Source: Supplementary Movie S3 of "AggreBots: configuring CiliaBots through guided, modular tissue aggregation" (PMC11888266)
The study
The authors grow small spheroids from human airway basal stem cells, which differentiate to carry motile cilia on their outer surface (CiliaBots). They join several young spheroids (building blocks, CBBs) into larger bodies (AggreBots) and test how shape and the distribution of active cilia relate to movement.

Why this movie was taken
It is part of the basic description of movement on a flat surface. The dark body is one mature (21–28 days old) AggreBot made from three CBBs (triangle design), apparently all from non-diseased donor cells, free in medium in a flat-bottom well. There is no fluorescent label. Left: the recording alone. Right: the same recording with a computed overlay; the grey line is the path of the body's centroid, and the green three-armed marks are centroid-to-vertex lines showing its orientation, drawn every 30 s of recording according to the methods. Recording was at 5 frames per second; the playback speed of this file is not stated. No clock or scale bar is visible. Other objects in the field are not identified.

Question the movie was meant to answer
Do the position and orientation of a three-CBB AggreBot change over time on a flat surface, and if so, in what pattern?

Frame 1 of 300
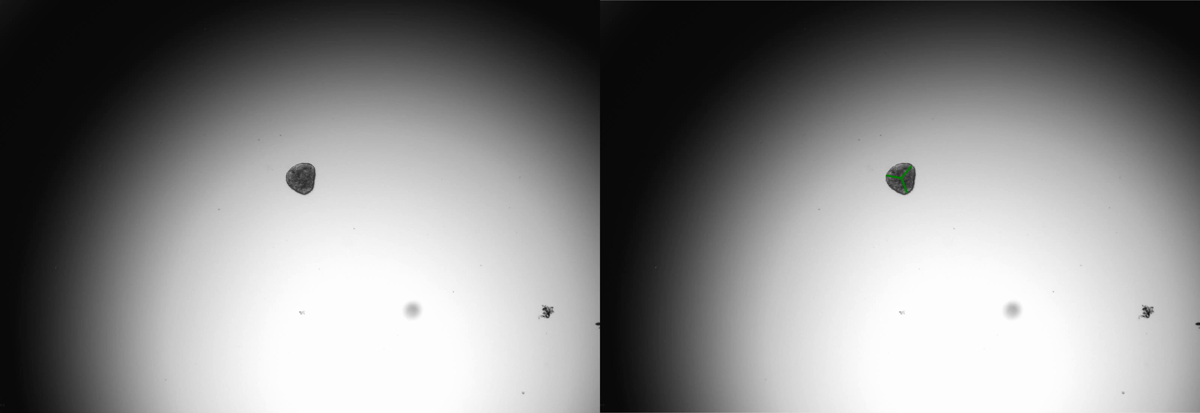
The body is an AggreBot, a small living tissue made by fusing three spheroids of human airway basal stem cells that then differentiated together. In airway epithelium, basal cells give rise to multiciliated cells, whose motile cilia are bent by axonemal dynein motors and normally drive mucus along the airway. Here the apical surface faces outward, so cilia push on the medium and the body itself should be driven. At this scale viscosity dominates and there is no coasting: speed and turning at each moment reflect the summed ciliary forces, plus drag from the nearby well floor. Unevenly distributed or oriented cilia should leave a net force, a net torque or both, and the movie tests which pattern results.

At the start, the three blocks have merged into one compact, dense body with a smooth continuous edge and no obvious seams, consistent with complete fusion and tissue rounding. Three blunt corners still record the triangular assembly, and they let the overlay's three-armed mark define an orientation. The cilia are too fine to resolve here, so their beating can only be inferred from movement, which a single frame cannot show. The small specks nearby, if they stay put, can help separate self-propulsion from drift of the medium.

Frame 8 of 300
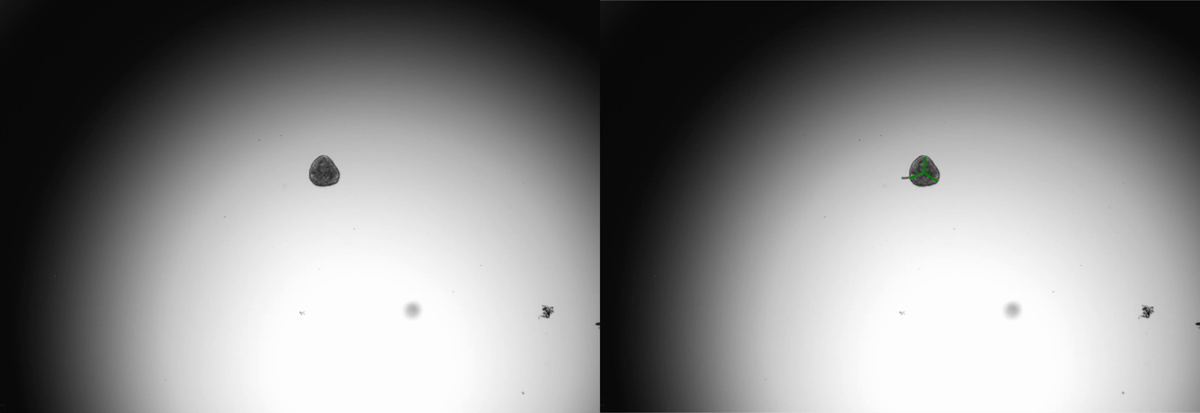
The AggreBot is swimming and turning together: it moves by roughly three-quarters of its own diameter while its corners rotate counterclockwise by about 40°, at a fairly steady rate. Its outline keeps the same three-cornered shape, so it is mostly pivoting in the plane of the floor rather than tumbling or deforming. Most nearby specks stay put, which argues against stage movement or bulk drift. Motile cilia on its surface are therefore the likely motor, although their beating is not resolved.

With inertia negligible, movement and turning at the same time imply that the ciliary forces leave both a net force and a net torque. The three blocks apparently all carry working cilia, so the imbalance probably comes from uneven ciliary coverage or beat direction. The path is also beginning to bend in the same sense as the rotation, as expected if the thrust is fixed relative to the tissue and turns with it. This arc is too short to establish circling.

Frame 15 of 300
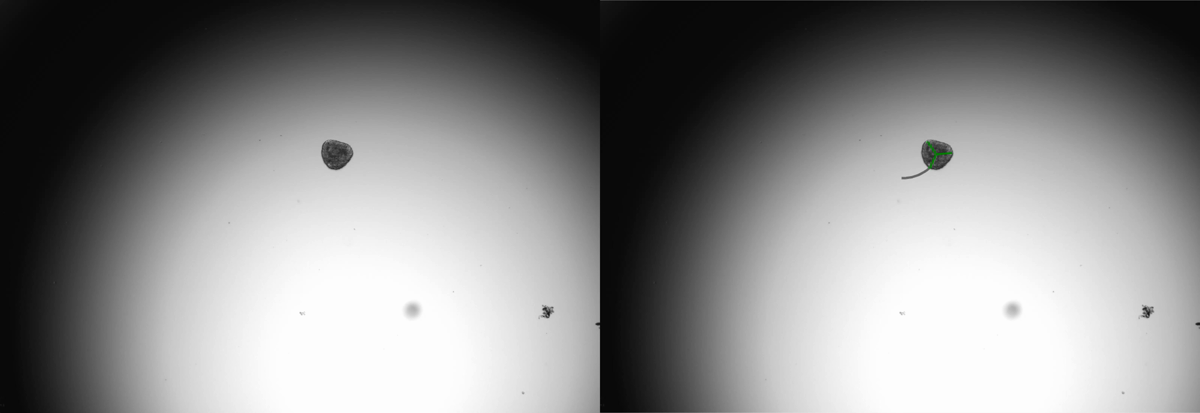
The AggreBot keeps swimming along a tightening-looking but in fact steady arc: it advances about 0.7 of its diameter, much as before, while its heading and its corners both rotate counterclockwise by roughly 40°. That match strengthens the earlier idea that thrust is fixed in the tissue. The cilia probably keep their beat directions and relative strengths over this time, so the same net force is simply carried around by the same net torque. The fused blocks move as one rigid body, with no visible bending or tumbling.

The bend implies a radius of a little over one body diameter. If force and torque stay constant, the path should close into a circle, which is still a prediction.

Most specks remain fixed, but one faint, out-of-focus speck behind the body travels nearly as far in a different direction. Some medium is therefore moving locally, perhaps ciliary flow, but that speck's drift does not match the AggreBot's course.

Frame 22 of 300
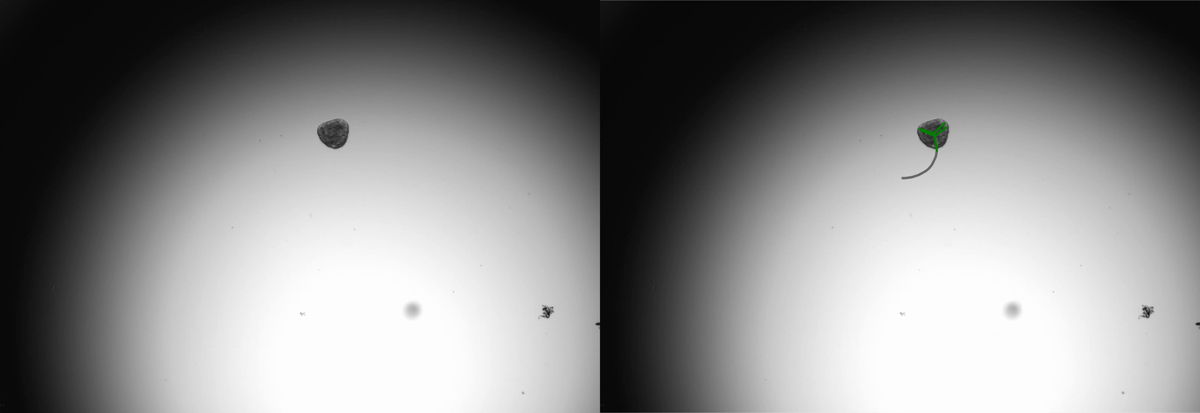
The AggreBot keeps turning its course as it swims. It advances about two-thirds of its diameter while its corners rotate another 30–35° counterclockwise, with no obvious pause or burst. Its course has now swung by roughly a quarter turn since the start and is beginning to point back to the other side. The constant coupling of advance and turning suggests that the ciliated epithelium is delivering nearly the same net thrust and torque throughout. Its three-cornered outline and internal texture also turn together, so the fused tissue still behaves as a rigid body rotating flat on or near the floor.

The faint speck behind it drifts steadily in nearly the opposite direction and slows by only about a tenth, although the gap between them widens from roughly two to three diameters. Flow from the cilia should weaken much faster with distance, so my earlier suggestion that they drive it looks less likely. A second speck creeps broadly the same way, suggesting a weak background current. That current would oppose the AggreBot's present course, which supports self-propulsion.

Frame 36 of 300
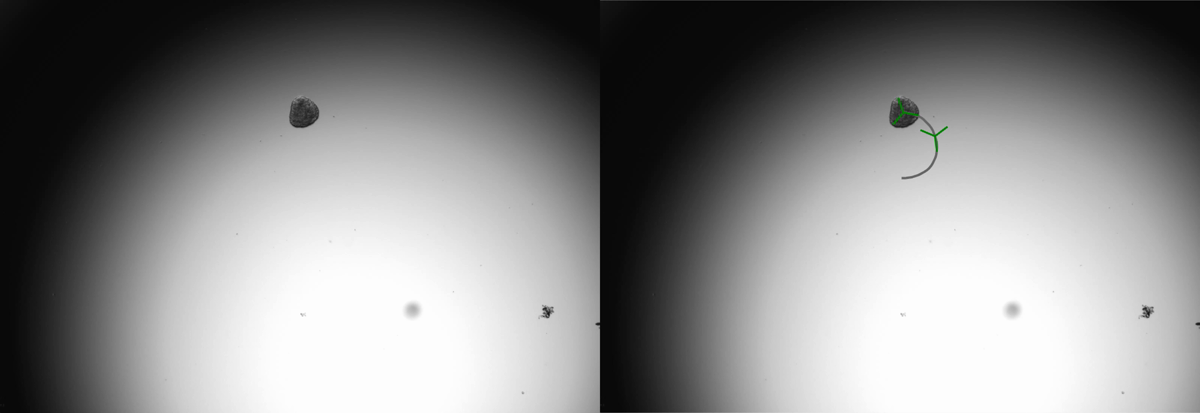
The AggreBot has now completed the first half of the predicted circle. Over this interval, twice as long as the previous ones, it swims about 1.2 body diameters while its corners turn another 65–70° counterclockwise. Its course turns by about the same amount, so it now swims nearly opposite to its starting direction, about two diameters across from where it began. The turning rate is unchanged within error, while forward speed is about 10% lower. The ciliated epithelium is therefore still delivering nearly the same net torque, with thrust that remains fixed in the tissue. A brief patch of stronger beating could hardly sustain this.

The first mark left on the path was made after the body had turned about 105–110°. If that is the 30 s mark, a full turn should take roughly 100 s; later marks can test this.

The faint speck keeps its direction while the AggreBot turns, supporting a background current independent of its swimming. Full closure of the circle remains unproven.

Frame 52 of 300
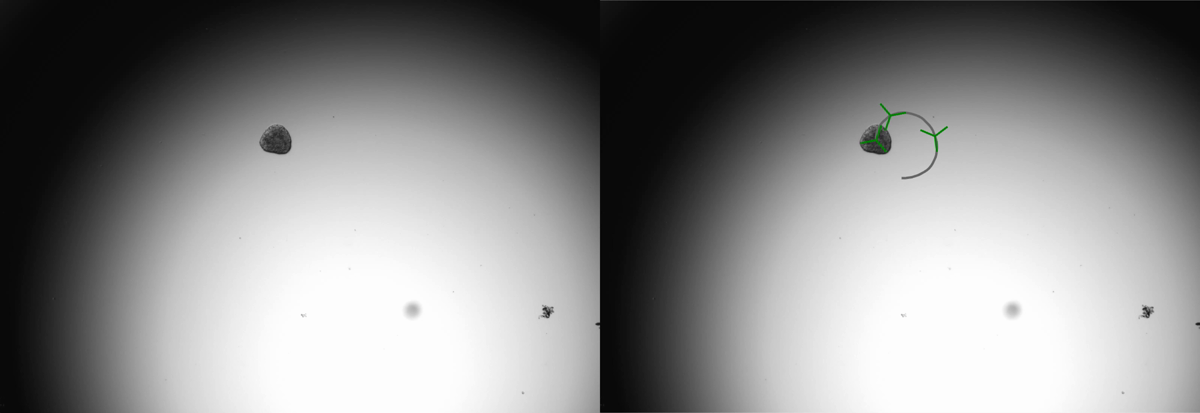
The AggreBot has now swum about three-quarters of a circle. It travels roughly 1.4 diameters along the curve while its corners and its course both swing another 85–90° counterclockwise, with no pause or tumble. The slightly slower pace of the previous interval persists. The path keeps a radius of about one diameter, so the ciliated epithelium probably still produces nearly constant torque and thrust, fixed in the tissue.

A second orientation mark, rotated about 95° from the first, agrees with a full turn of roughly 105 s if marks are 30 s apart.

The course has now turned from largely against the faint speck's drift to partly along it, yet the body does not speed up. Any current at the body's level must therefore be weak; the out-of-focus speck probably rides faster fluid at another height. Drift contributes little, which strengthens the case for ciliary self-propulsion. A speck that had lain still is gone once the body has swum over it, while one nearby remains. The cilia may have swept up a loosely held particle, but the moment of removal is hidden. Closure still requires the last quarter turn.

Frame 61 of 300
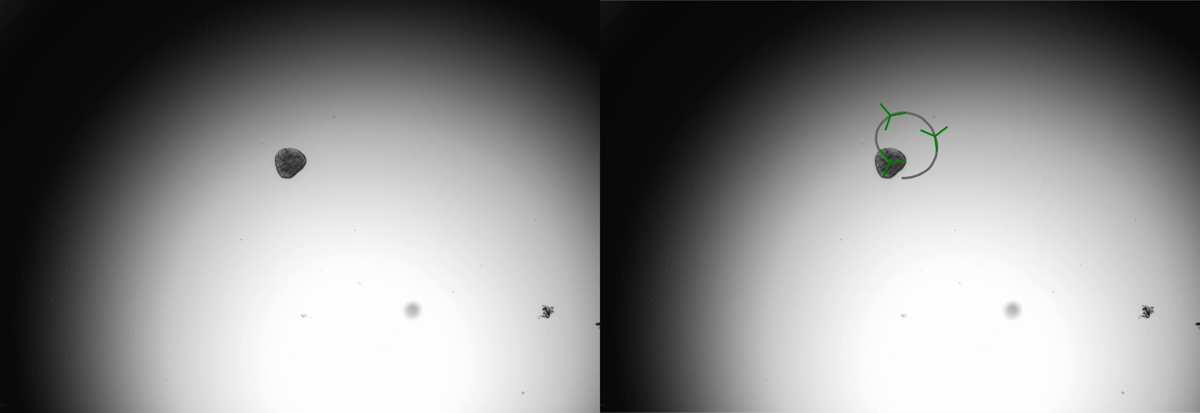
The AggreBot is approaching the end of its first loop without any obvious change in the motor behind it. It swims about 0.85 diameters while its corners and course each turn another 45–50° counterclockwise. Its pace recovers by about 9% after the slower stretch around the far arc and first flank. The ciliated epithelium therefore probably still delivers nearly the same net thrust and torque, fixed in the tissue. Its start point lies about 0.6 diameters ahead, and its present curvature should carry it back to within a small fraction of a diameter of there.

Its course now runs partly or nearly along the faint speck's drift, but the speed only returns towards that of the first frames. The speck itself moves at about two-thirds of the body's speed, so a current that strong at the body's level should change its pace far more. This is a stronger test than before that current contributes little there.

A tiny speck uncovered behind the body then stays put. It probably adheres to the well floor, although a mark in the optics is possible, so its stillness neither shows nor rules out ciliary flow.

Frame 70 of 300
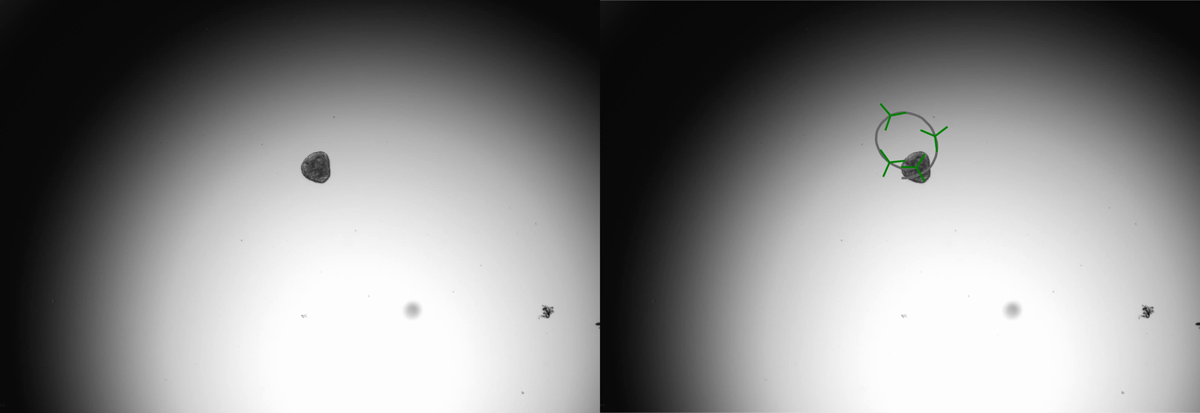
The AggreBot has completed one full turn and come back past its starting point, so circling is now observed. It advances about 0.9 diameters while its corners and course each turn another 50° or so counterclockwise, at a pace that has climbed back to that of the opening frames. The ciliated epithelium has probably kept its thrust and torque nearly constant, and fixed in the tissue, through a whole revolution.

The loop does not close exactly: its centre passes about a third of a diameter inside the beginning of the path. The faint speck still drifts roughly the other way, so that current is a poor explanation for the offset. A small change in the balance of ciliary thrust and torque, or in drag near the floor, could tighten the path, but one loop cannot distinguish these.

A third orientation mark, turned about 115° from the second, fits a turning time of roughly 100 s. A second loop will show whether the inward offset persists.

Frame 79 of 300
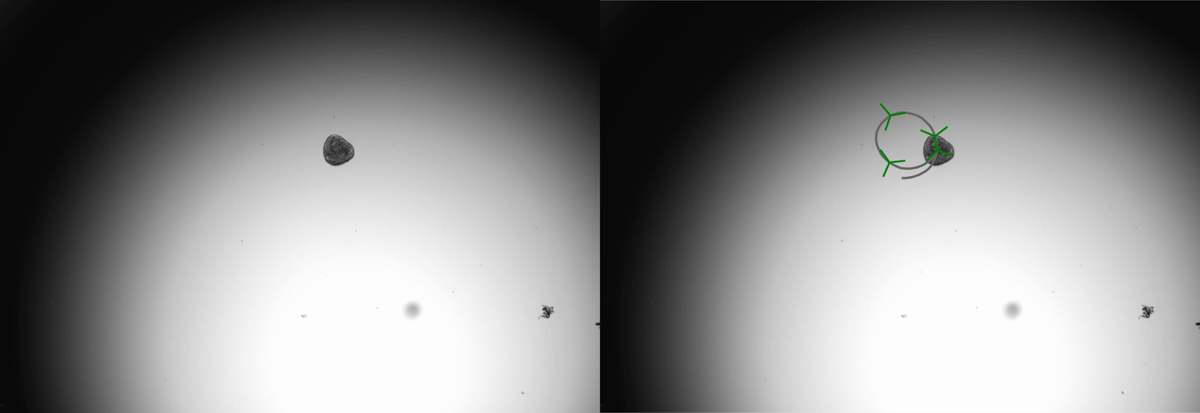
The AggreBot has started a second loop with its propulsion essentially unchanged, so circling looks like a sustained behaviour. It swims about 0.9 diameters at a steady pace while its corners rotate another 45–50° counterclockwise and its course swings by a similar amount. Ciliary thrust and torque therefore probably remain nearly constant and fixed in the fused tissue.

The inward offset seen at the end of the first loop has disappeared: the new path now meets the old one on the side next to the first orientation mark. This weakens my suggestion that the path was tightening, and fits better with a loop of similar radius whose centre has shifted slightly. A brief imbalance in ciliary force, or uneven drag against the floor, could cause such a shift.

As the body approaches that first mark, about half a diameter away, its corners are still some 45–50° short of the marked orientation. At its present ratio of advance to turning, only about 25° of that can be made up on the way. The body therefore comes back to the same place before it comes back to the same orientation, as a displaced loop would require.

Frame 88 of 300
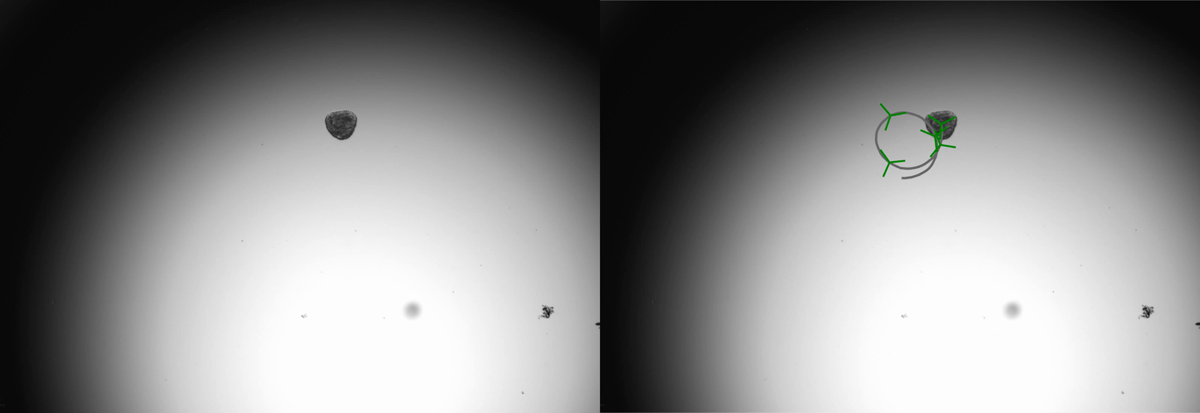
The AggreBot keeps circling, but its second loop does not retrace the first. It swims about 0.9 diameters at a steady pace while its corners turn another 40–45° counterclockwise, so the cilia probably still deliver much the same thrust and torque. Having met the old path, it now crosses outside it, roughly 0.4 diameters away, where a tighter loop would have stayed inside. This supports a loop of similar size whose centre has shifted. The shift runs roughly against the faint speck's earlier drift, so uneven floor drag or small changes in ciliary force balance are likelier causes.

The body comes within a few degrees of the first mark's orientation only now, about 0.4 diameters beyond that mark. A fourth orientation mark lies close to the first but about 40–45° short of a full turn. Three 30 s intervals thus cover roughly 315–320°, giving a little over 100 s per turn.

A speck that has lain still meets the leading edge of the body and is no longer visible outside it. It may have been taken up against the ciliated surface or covered; if it does not reappear when the body has passed, it was only loosely held.

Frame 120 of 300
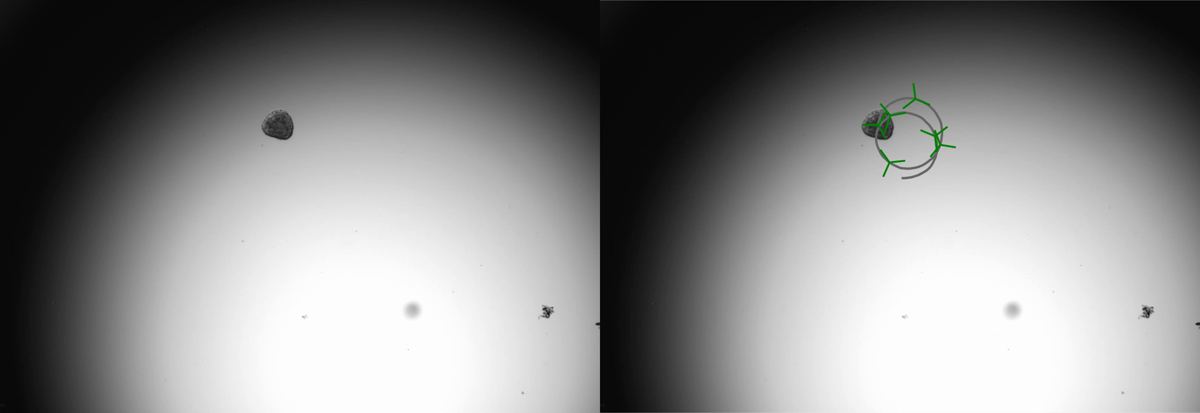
The AggreBot swims around nearly half of its second loop, and the way the loops separate and meet again points to a displaced circle, not a wider one. It travels about 2.8 body diameters while its corners and course each turn another 155–160° counterclockwise, with no clear stall or tumble. It ran about half a diameter outside the first loop along the far arc, but now comes back onto it at the opposite flank. Its radius therefore remains about one diameter, so the epithelium probably still has nearly the same ratio of ciliary torque to thrust.

A lasting change in that ratio should have altered the whole loop. A brief ciliary imbalance, uneven floor drag or slow drift could instead have moved its centre, and these remain unresolved.

A fifth orientation mark, a little over a quarter turn beyond the fourth, fits the period of about 105 s. A small speck just ahead stays put as the body approaches, but it may be stuck, so it cannot report ciliary flow.

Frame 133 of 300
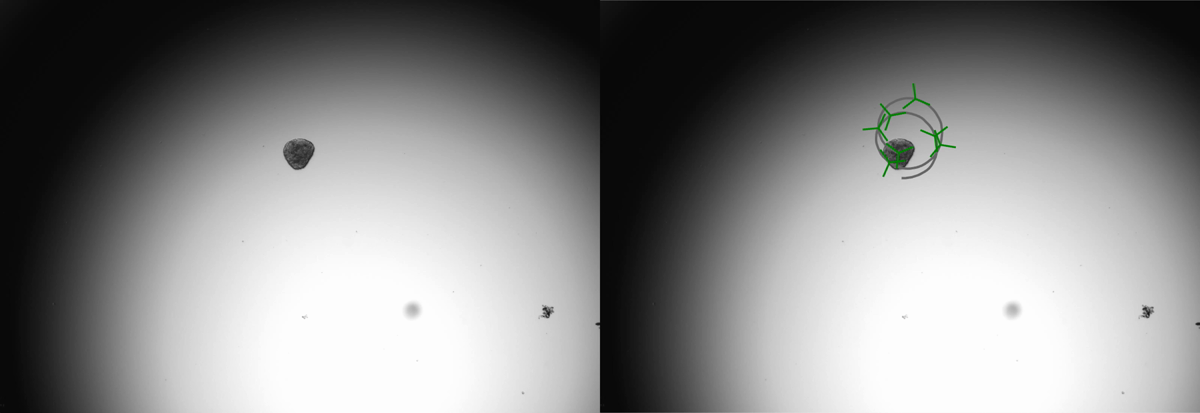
The AggreBot is closing its second loop with unchanged propulsion. It swims about 1.2 diameters at a steady pace while its corners turn roughly 70° counterclockwise and its course bends with them, so ciliary thrust and torque probably remain nearly constant and fixed in the tissue.

Having met the old path at the flank, it now passes about 0.4 diameters inside it, after running outside on the far arc. This is what a displaced circle of similar size predicts. The first loop also ended inside its own beginning, so the centre seems to shift the same way on both turns. That weakens my idea of a brief ciliary imbalance and favours a lasting bias, perhaps a slight floor tilt, uneven drag or slow flow near the floor. The faint speck still drifts roughly the opposite way, so its current cannot simply be carrying the body.

A sixth orientation mark, now uncovered where the body was previously, fits the period of about 105 s.

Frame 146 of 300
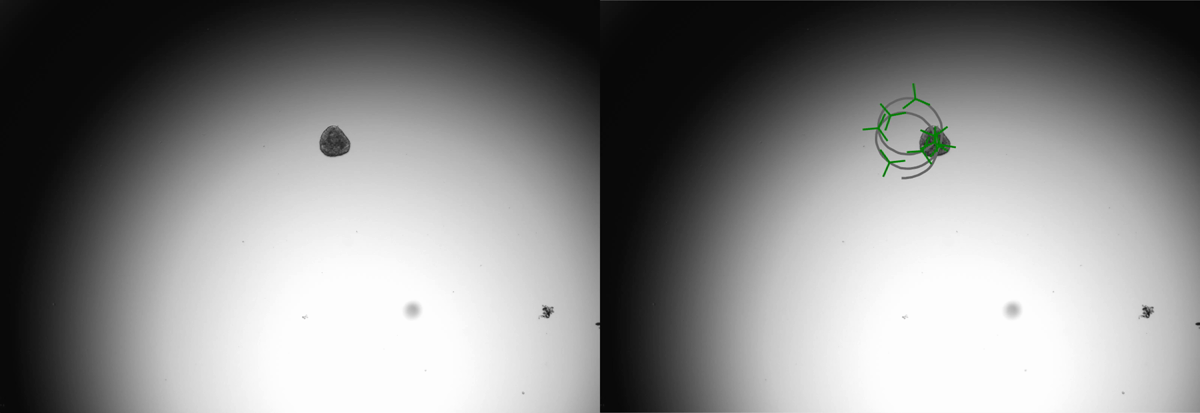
The AggreBot has now made about two full turns, and it enters a third loop with its propulsion apparently unchanged. It swims roughly 1.2 diameters while its corners rotate another 60–65° counterclockwise and its course bends by nearly as much. Its speed shows no clear stall or burst, so the cilia probably keep nearly the same summed thrust and torque, fixed in the rigid tissue.

Having passed inside the older path, the body now comes back onto it beside the first and fourth orientation marks, heading obliquely outward. It made a similar crossing one lap earlier. The near side of the path has stepped inward twice in the same sense, which strengthens the idea of a circle whose centre is slowly drifting under a lasting bias. Floor tilt, uneven drag or slow near-floor flow all remain possible. If the bias persists, the third loop should again run outside the previous one on the far arc.

A seventh orientation mark, just uncovered, fits the period of about 105 s.

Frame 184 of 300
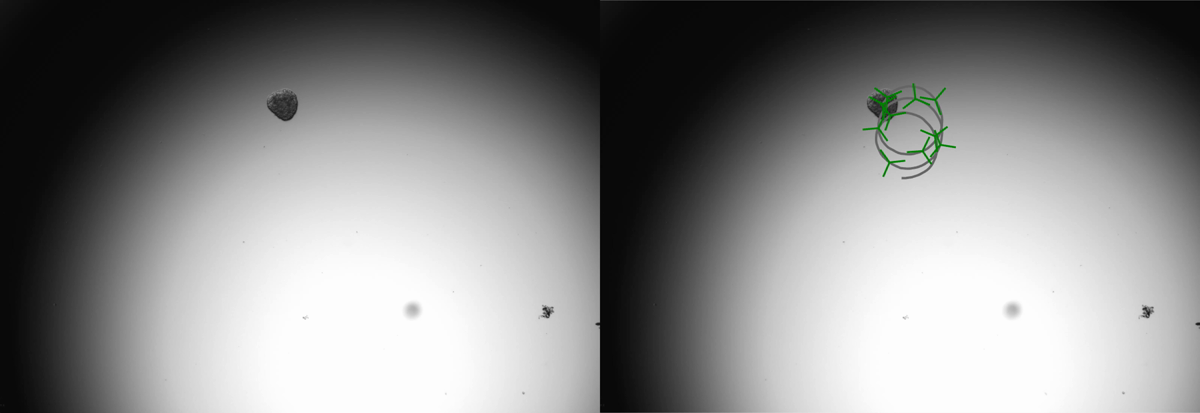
The AggreBot swims just over half of its third loop and fulfils the prediction: along the far arc it runs outside the second loop by about 0.4 body diameters, much as the second ran outside the first. It covers about 3.4 diameters while its course and corners turn roughly 190–200° counterclockwise, without a stall, burst or tumble, and an eighth orientation mark fits the period of about 105 s. Cilia across the rigid tissue therefore probably still deliver nearly constant thrust and torque.

The repeated offset helps locate its cause. Constant forces fixed in the tissue turn with it and should simply close a circle, whereas a steady shift of the centre needs a bias fixed relative to the well. Slight tilt, uneven floor drag or slow near-floor flow could supply it, at only about 6–7% of the swimming speed. A ciliary change recurring once per rotation could mimic this but seems less likely.

